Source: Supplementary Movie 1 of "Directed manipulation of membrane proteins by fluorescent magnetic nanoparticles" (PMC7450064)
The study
The authors attach fluorescent magnetic nanoparticles (100 nm core, red dye, streptavidin surface) to membrane molecules, track single particles, and test what a magnetized needle does to their motion, on artificial bilayers and on living cells.

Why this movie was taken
It is the basic test in a cell-free system. There are no cells. Particles are bound to biotinylated lipid (DSPE-PEG(2k)-biotin) in a supported lipid bilayer on glass and filmed by TIRF. White spots are particles; the bilayer itself is not seen. One particle is followed before, during and after the needle is applied, with the tip beyond the right side of the field. The coloured line is that particle's trajectory, coloured by time (apparently blue early, red late), laid over the raw video. The field shown changes size between parts; frames are not labelled by phase. The printed clock runs from 00:43 to 09:34 in the frames seen, probably min:s. Playback is stated as 5 times real speed. Scale bar 1 µm.

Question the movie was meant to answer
How does a lipid-bound particle move in the bilayer without and with the magnetic needle?

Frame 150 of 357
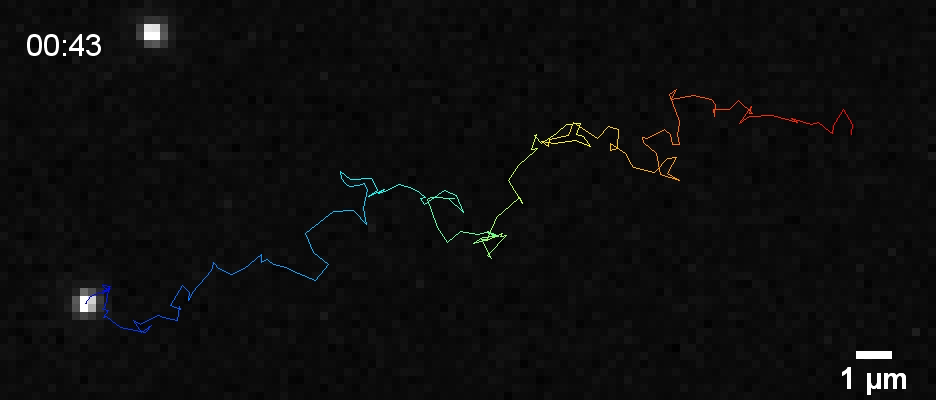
The lipid bilayer is a two-dimensional fluid: its lipids are constantly jostled by thermal motion and trade places, so anything anchored to them wanders sideways while staying in the membrane plane. Here the anchor is DSPE-PEG-biotin, whose two acyl chains sit in the leaflet while its PEG tether holds the streptavidin-coated nanoparticle just above it. One particle may grip several biotinylated lipids, and those anchors probably set much of its drag. With no cytoskeleton, membrane proteins or motors, only thermal kicks, viscous drag, surface defects and the magnet should matter.

The "Before magnet" part shows this unforced wandering. From 00:00 to 00:24 the particle strays up to 5.6 µm away from the side where the needle will be, turns back, and ends only about 2 µm away from that side and 2.6 µm across it. Its steps give a diffusion coefficient of roughly 0.35 µm²/s and no drift toward the needle side, so any steady flow that way was too weak to detect.

A "Magnet engaged" card follows, so the needle is now pulling. At this scale inertia is negligible, and a small sideways force should add a steady drift to the random steps. The particle sits at 00:43 at the start of a route that runs about 21 µm toward the needle, yet contains reversals, sideways excursions and small tangles, as expected if thermal motion persists under a directional bias. A second particle nearby will help to show whether neighbours respond alike.

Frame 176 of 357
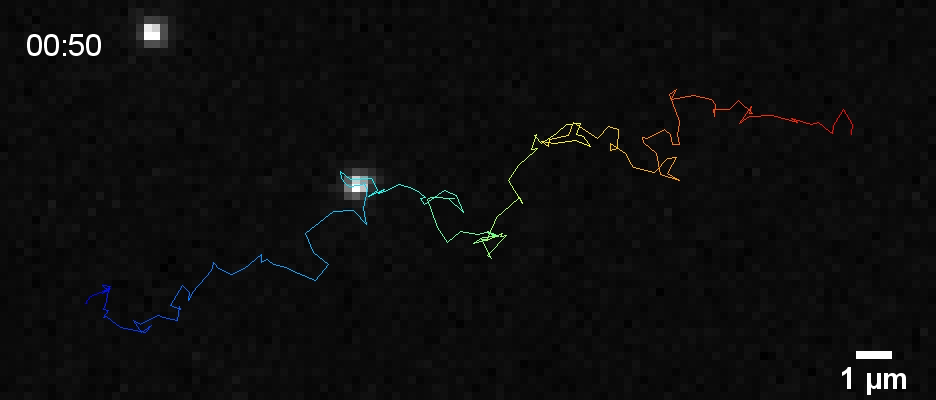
The lipid-anchored particle drifts toward the needle while still jittering, as expected if a steady magnetic pull adds to thermal kicks. In 7 s it travels about 7.5 µm toward the needle and 3.3 µm sideways, a mean forward speed near 1 µm/s. Progress is uneven: it dawdles at first, advances fastest around 00:46 to 00:49, then slows in a small fold of its path. Random steps helping or opposing a constant force could produce this, so changing force or drag need not be invoked. With the mobility seen before the needle, about 0.35 µm²/s, a pull of only some 12 femtonewtons would suffice. Diffusion alone would typically spread the particle about 2 µm in this time, so chance is an unlikely explanation.

The neighbouring particle stays fixed, without even diffusing. It is probably stuck to the glass or a bilayer defect, so it cannot test whether mobile neighbours respond alike. It does rule out stage drift. The absence of drift before the needle argues against a steady flow, but not against flow set up when the needle arrived.

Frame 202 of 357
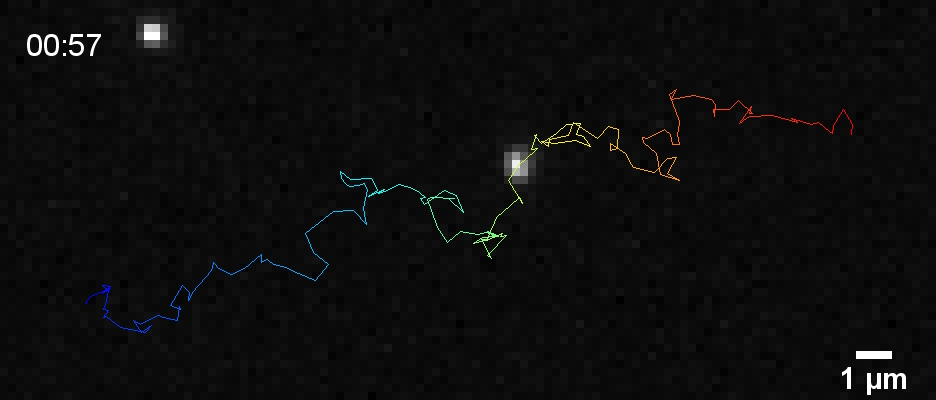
The pull toward the needle continues while thermal kicks still dominate from second to second. Over about 7 s the lipid-anchored particle gains 4.4 µm toward the needle, roughly 0.6 µm/s, slower than before. It advances about 3 µm between 00:51 and 00:53, slips back nearly 1 µm and sideways, moves on, and dwells in a small tangle at 00:54 to 00:56. That pause could be brief pinning at a bilayer defect, but ordinary diffusion suffices to explain it.

Sideways motion, across the pull, is a useful internal control: the particle wanders about 2 µm one way, then about 2.5 µm back, leaving little net displacement. These steps suggest diffusion of roughly 0.3 µm²/s, close to its value before the needle, so the anchor has not become freer or stickier under the pull. With that mobility, diffusion alone would spread it about 3 µm since 00:43, against the 12 µm gained toward the needle. The neighbour remains immobile, so flow set up by the needle is not excluded.

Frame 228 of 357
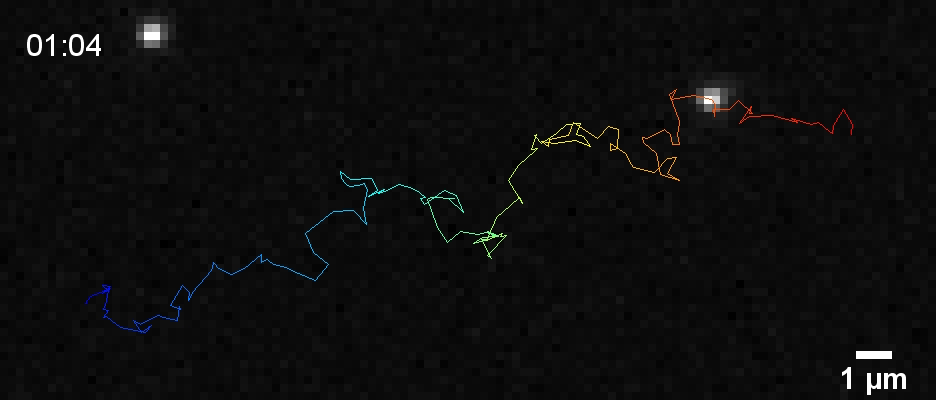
The same steady pull on a thermally jostled anchor still describes the motion: the lipid-bound particle gains 5.4 µm toward the needle in about 7 s, roughly 0.8 µm/s. It shuttles back and forth over about 1.2 µm around 00:58 to 00:59, runs forward about 3.5 µm by 01:01, doubles back in a fold, then advances again by 01:04.

The three intervals so far average 1.1, 0.6 and 0.8 µm/s. With diffusion near 0.3 µm²/s, chance alone would scatter 7 s averages by about 0.3 µm/s, so they fit a constant force near 11 fN. Scatter along the pull is about as large as across it, both near 0.2 to 0.4 µm²/s, suggesting that the force adds drift without visibly changing the jitter.

The particle has also moved about 5.7 µm sideways since 00:43, either a slightly oblique pull or diffusion. The neighbour remains stuck, so it cannot show whether the water or bilayer began to flow when the needle arrived.

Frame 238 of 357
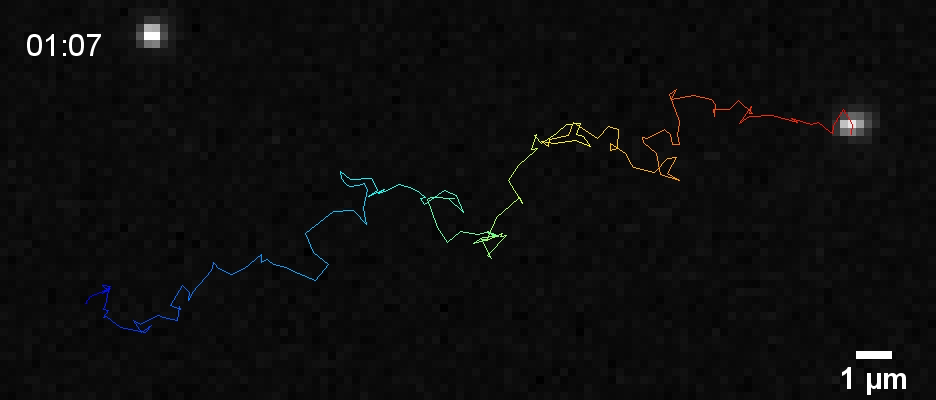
The steady pull still explains the motion, and this is the last and fastest stretch: the lipid-anchored particle gains about 3.9 µm toward the needle in under 3 s, roughly 1.4 µm/s. It advances about 1 µm, pauses for about half a second at 01:05, then jumps 1.7 µm and continues to the end of its track. A stronger pull closer to the needle could speed it up, but over so short a window diffusion alone shifts the average by about 0.5 µm/s, and the run as a whole shows no significant acceleration.

Overall, the particle has gone about 21 µm in 24 s, a mean drift near 0.9 µm/s. In the 24 s before the needle it ended about 2 µm the other way. With diffusion near 0.3 µm²/s, chance would spread it only about 4 µm along that axis, while the net sideways shift, now about 5 µm, is unremarkable for diffusion and requires no oblique pull. The implied force is about 12 fN. The neighbour remains stuck, so flow arising only while the needle is present is still not tested.

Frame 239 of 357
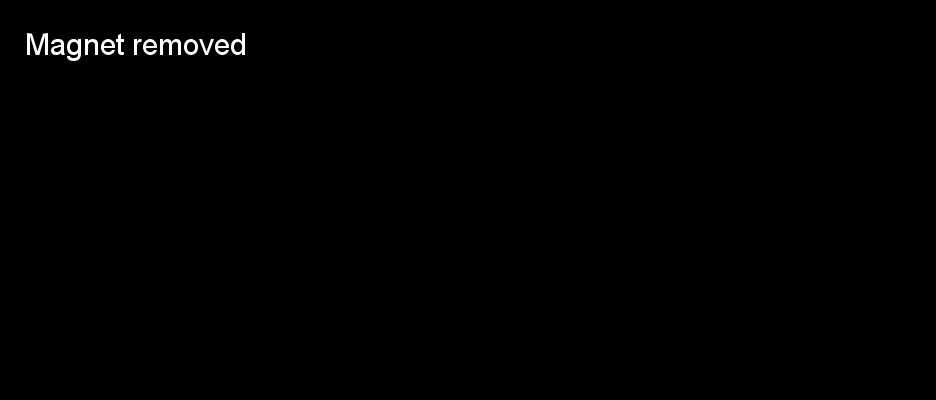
No motion of the lipid-anchored particle is visible in this interval: a title card reading "Magnet removed" replaces the image, closing the stretch that began with "Magnet engaged" and in which the particle was drawn 21 µm toward the needle.

Removing the needle takes away the field gradient, and so the pull, while the bilayer's thermal agitation and the drag on the anchor should stay the same. Drag stops so small a particle from coasting, probably within a nanosecond, so directed drift should end as soon as the force does, leaving only diffusion like that seen before the needle.

This is the test of reversibility. If mobility stays near 0.3 µm²/s, the particle should wander only about 4 µm along the needle axis in 24 s, in either direction. Continued drift of about 0.9 µm/s toward the former needle side would instead point to a flow that began with the needle and outlasted it, or to a slow change in the sample. Unchanged jitter without drift would support a magnetic pull.

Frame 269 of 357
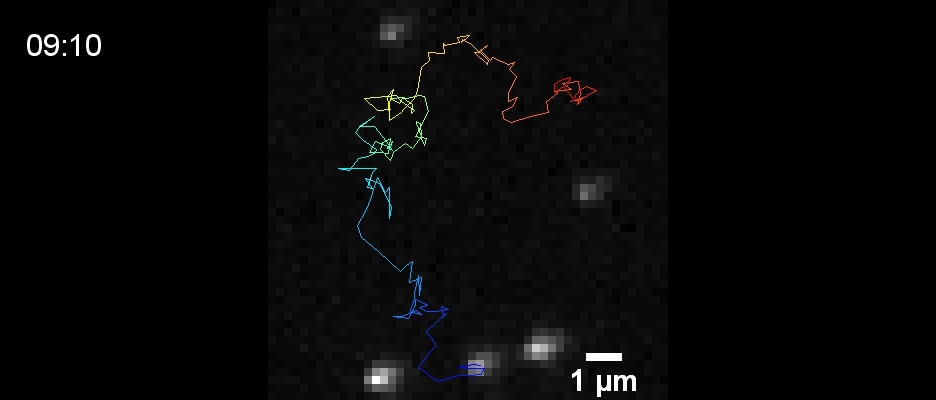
With the needle gone, the lipid-anchored particle should be left with only thermal agitation and bilayer drag. The clock now reads 09:10, and the particle sits at the early end of a route that shows what it will do next.

That route lacks the earlier directional bias. It first strays up to about 4 µm away from the former needle side, then returns past its start, ending only about 2.5 µm toward that side and nearly 8 µm across it. If it lasts until about 09:34, earlier drift would have carried the particle about 21 µm. The sideways shift is about twice the typical spread expected at 0.3 µm²/s, so it could be chance or mobility could be somewhat higher. Either way, the anchor evidently remains mobile.

This favours a magnetic pull over persistent flow, though not over transient flow during needle use. Several neighbours are visible, but one image cannot show which are mobile.

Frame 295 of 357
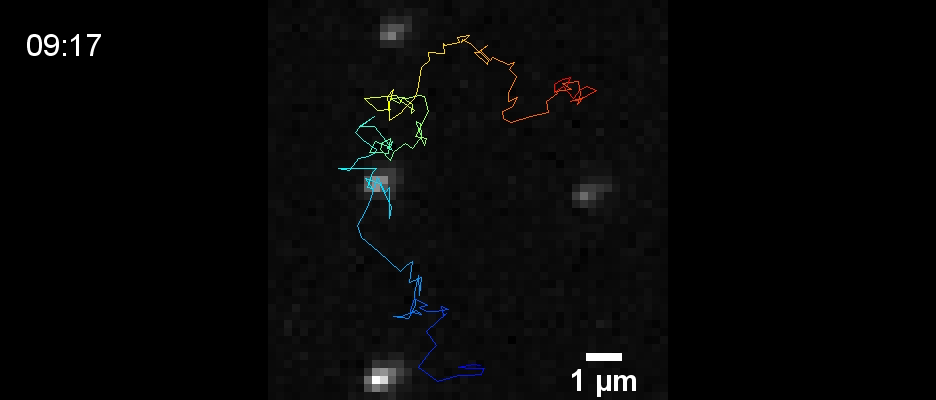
With the needle gone, the lipid anchor wanders on thermal kicks and is no longer carried toward the former needle side. In 7 s the particle ends about 2.8 µm away from that side, whereas the earlier drift would have taken it about 6 µm toward it. It moves about 5 µm across that axis, mostly in two excursions of 2 to 2.5 µm each, separated by slower jitter around 09:12 to 09:14.

That sideways run is about 2.5 times the typical spread at 0.3 µm²/s. These steps suggest about 0.3 to 0.35, no different from the mobility before and during the pull within the error of so short a track, though a weak sideways flow cannot be excluded. The particle is at least as mobile as before, so the lost bias is not due to sticking.

Three neighbours stay fixed, ruling out stage drift and showing that stuck and mobile particles share this bilayer. A fourth, brighter neighbour is itself mobile: it diffuses about 1 µm in under a second and crosses the edge of the field.

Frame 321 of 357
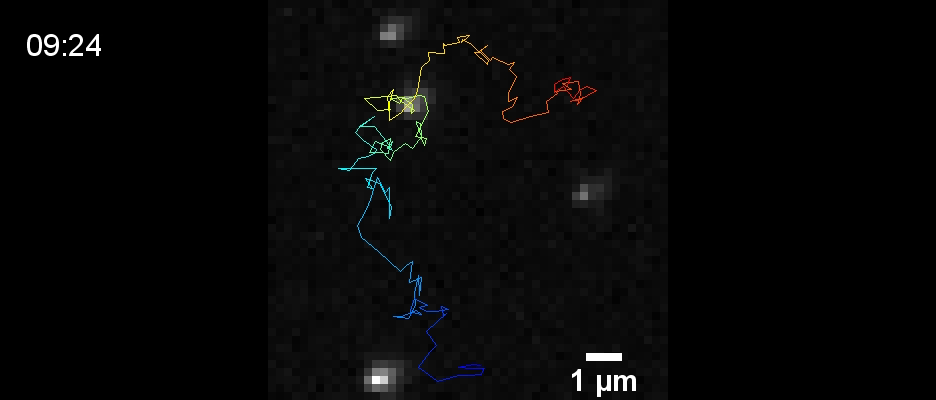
Thermal diffusion still accounts for the motion: the lipid-anchored particle backs up about 1.1 µm from the former needle side, shuttles in a small tangle around 09:19 to 09:21, moves over 1 µm toward that side, then retreats again. Its net gain there is 0.9 µm in 7 s, leaving it about 2 µm farther from that side than at 09:10. The earlier pull would have carried it some 12 µm toward that side since then.

These steps suggest diffusion nearer 0.2 µm²/s, slower than in the preceding seconds but within the scatter expected of so few steps. Pooled since removal, mobility is about 0.25 to 0.3, implying an earlier pull near 12 fN and no clear effect of the needle on mobility itself.

Sideways travel slows from about 0.7 to 0.3 µm/s, which gives little support to steady cross-flow, though the 7.2 µm total remains large for chance. A bright particle twice shows for about a second at the field's edge, near where the mobile neighbour left and about as bright, so it is probably the same particle straying back; the three stuck ones remain fixed.

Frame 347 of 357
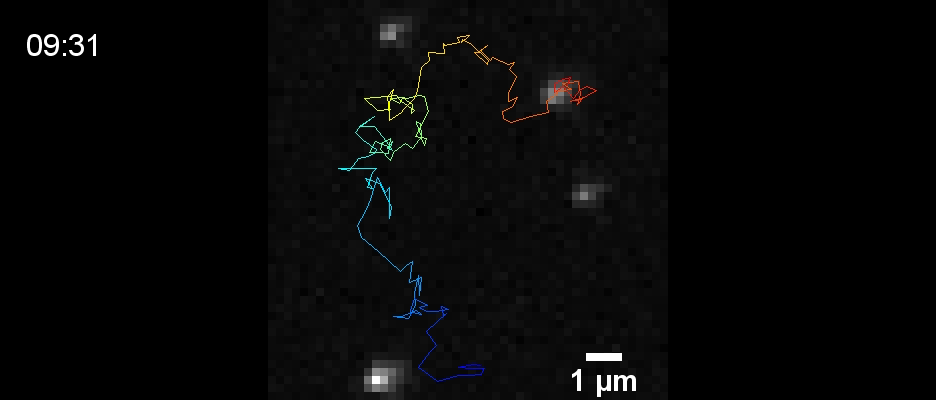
Thermal motion alone, with the needle gone, produces a run that resembles the pull. The lipid-anchored particle backs up nearly 1 µm, then loops nearly 2 µm sideways and back while gaining almost 5 µm toward the former needle side. Its net 4 µm in 7 s comes close to the slowest magnet-on interval and is about twice the expected spread at 0.3 µm²/s. Before the needle was applied, the same particle made a run of similar size in the opposite direction. One short run is therefore weak evidence of a force; persistence is what sets the magnet-on track apart. Since 09:10 the particle has gained only about 2 µm, against some 19 µm expected from the earlier drift.

A brighter mobile neighbour wanders in, moves about 3 µm across the needle axis, returns to the edge where it entered and leaves. It gains only 1 to 2 µm toward the needle side while the tracked particle gains about 3, and the two show almost no correlation from step to step. They thus appear to be kicked independently, which argues against a strong shared flow now, though not during needle use. The stuck particles remain fixed.

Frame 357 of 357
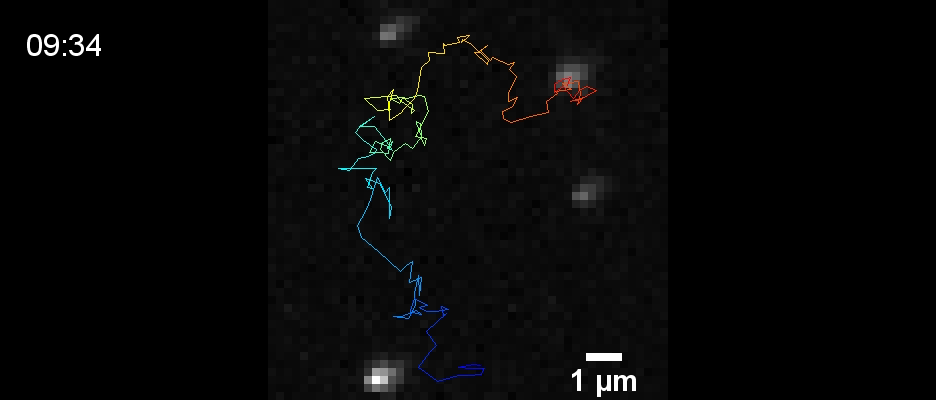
Thermal diffusion ends the record as it has run since removal, with the lipid-anchored particle jittering inside a tangle about 1 µm across. Over under 3 s it steps about 0.8 µm toward the former needle side, swings back and forth across that axis, retreats, and finishes only about 0.4 µm ahead. The earlier drift would have carried it about 2.5 µm. These few steps suggest about 0.15 µm²/s, too few to distinguish brief confinement from chance, and the preceding run, which briefly resembled the pull, does not continue.

Over the whole 24 s, the particle has gained about 2.4 µm toward that side, against 21 µm with the needle, about 2 µm the other way before it, and a diffusive spread near 4 µm. Its 8 µm sideways shift remains somewhat large for chance. With mobility similar before, during and after the needle, a pull near 12 fN that adds reversible drift to unchanged thermal motion fits best. That estimate rests on one particle, and flow during needle use remains untested because the only neighbour followed then was stuck.

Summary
A fluid bilayer lets lipid anchors diffuse sideways, and a magnetic nanoparticle tethered to biotinylated lipids reports that motion. Thermal kicks jostle the complex, drag from the bilayer and water resists it, and the needle's field gradient adds a weak sideways force.

Before the needle, from 00:00 to 00:24, the particle wanders without drift toward the needle side: it strays up to 5.6 µm away from that side and ends about 2 µm away. With the magnet engaged, from 00:43 to about 01:07, it travels about 21 µm toward the needle. Its speed averages 0.9 µm/s but is uneven, with pauses, reversals and sideways excursions as thermal motion continues. After the magnet is removed, from 09:10 to 09:34, it backs up, wanders and loops, ending only about 2.4 µm toward the former needle side and 8 µm across.

Mobility is similar in all three parts, about 0.3 to 0.35 µm²/s. A force of roughly 12 fN, adding drift to unchanged diffusion, explains the difference. Stuck neighbours during and after the pull rule out stage drift in those parts.

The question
The movie answers it for one particle. Without the needle, the lipid-bound particle diffuses with no detectable bias along the needle axis, both before (frames 31 to 119) and after (frames 269 to 357). With the needle it moves in a persistent, jittery drift toward it (frames 150 to 238), and the effect is reversible. Over equal 24 s periods, its displacements toward the needle side are about -2, 21 and 2.4 µm, against a diffusive spread near 4 µm. Title cards name each part.

Three limits remain. Only one mobile particle was followed during the pull, and its only neighbour then was stuck, so flow present only while the needle was there is not excluded. The parts are separated by 19 s and about eight minutes, so I rely on the movie's description for the particle's identity; it is dimmer in the last part, perhaps from focus or bleaching. The force is inferred from drift and diffusion, not calibrated.

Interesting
1. The anchor seems to dominate drag. Mobility near 0.3 µm²/s implies about ten times the drag of a free 100 to 150 nm sphere in water. Several biotin lipids per particle, or proximity to the surface, could explain this. For vesicles tethered to a supported bilayer, earlier work treats tether friction as a sum over tethers and finds added friction that depends on vesicle size and distance to the bilayer (PMC8517973). Moderately sure; the number of anchors is not seen. Test by titrating biotin lipid or using monovalent streptavidin.

2. Stuck and mobile particles share the bilayer, and the one stuck during the pull did not move. Defects or glass contact may hold particles against roughly 10 fN. Sure of the immobility, unsure of the cause. Test with a fluorescent bilayer, photobleaching recovery, biotin-free controls and stronger fields.

3. The particle shifts to the same side, across the needle axis, in all three parts, about 2.6, 5 and 8 µm, roughly 2.4 times the expected combined spread. This could be weak flow or chance; after removal, a mobile neighbour that went about 3 µm across and returned gives flow little support. Low confidence. Test with many mobile particles and non-magnetic controls.

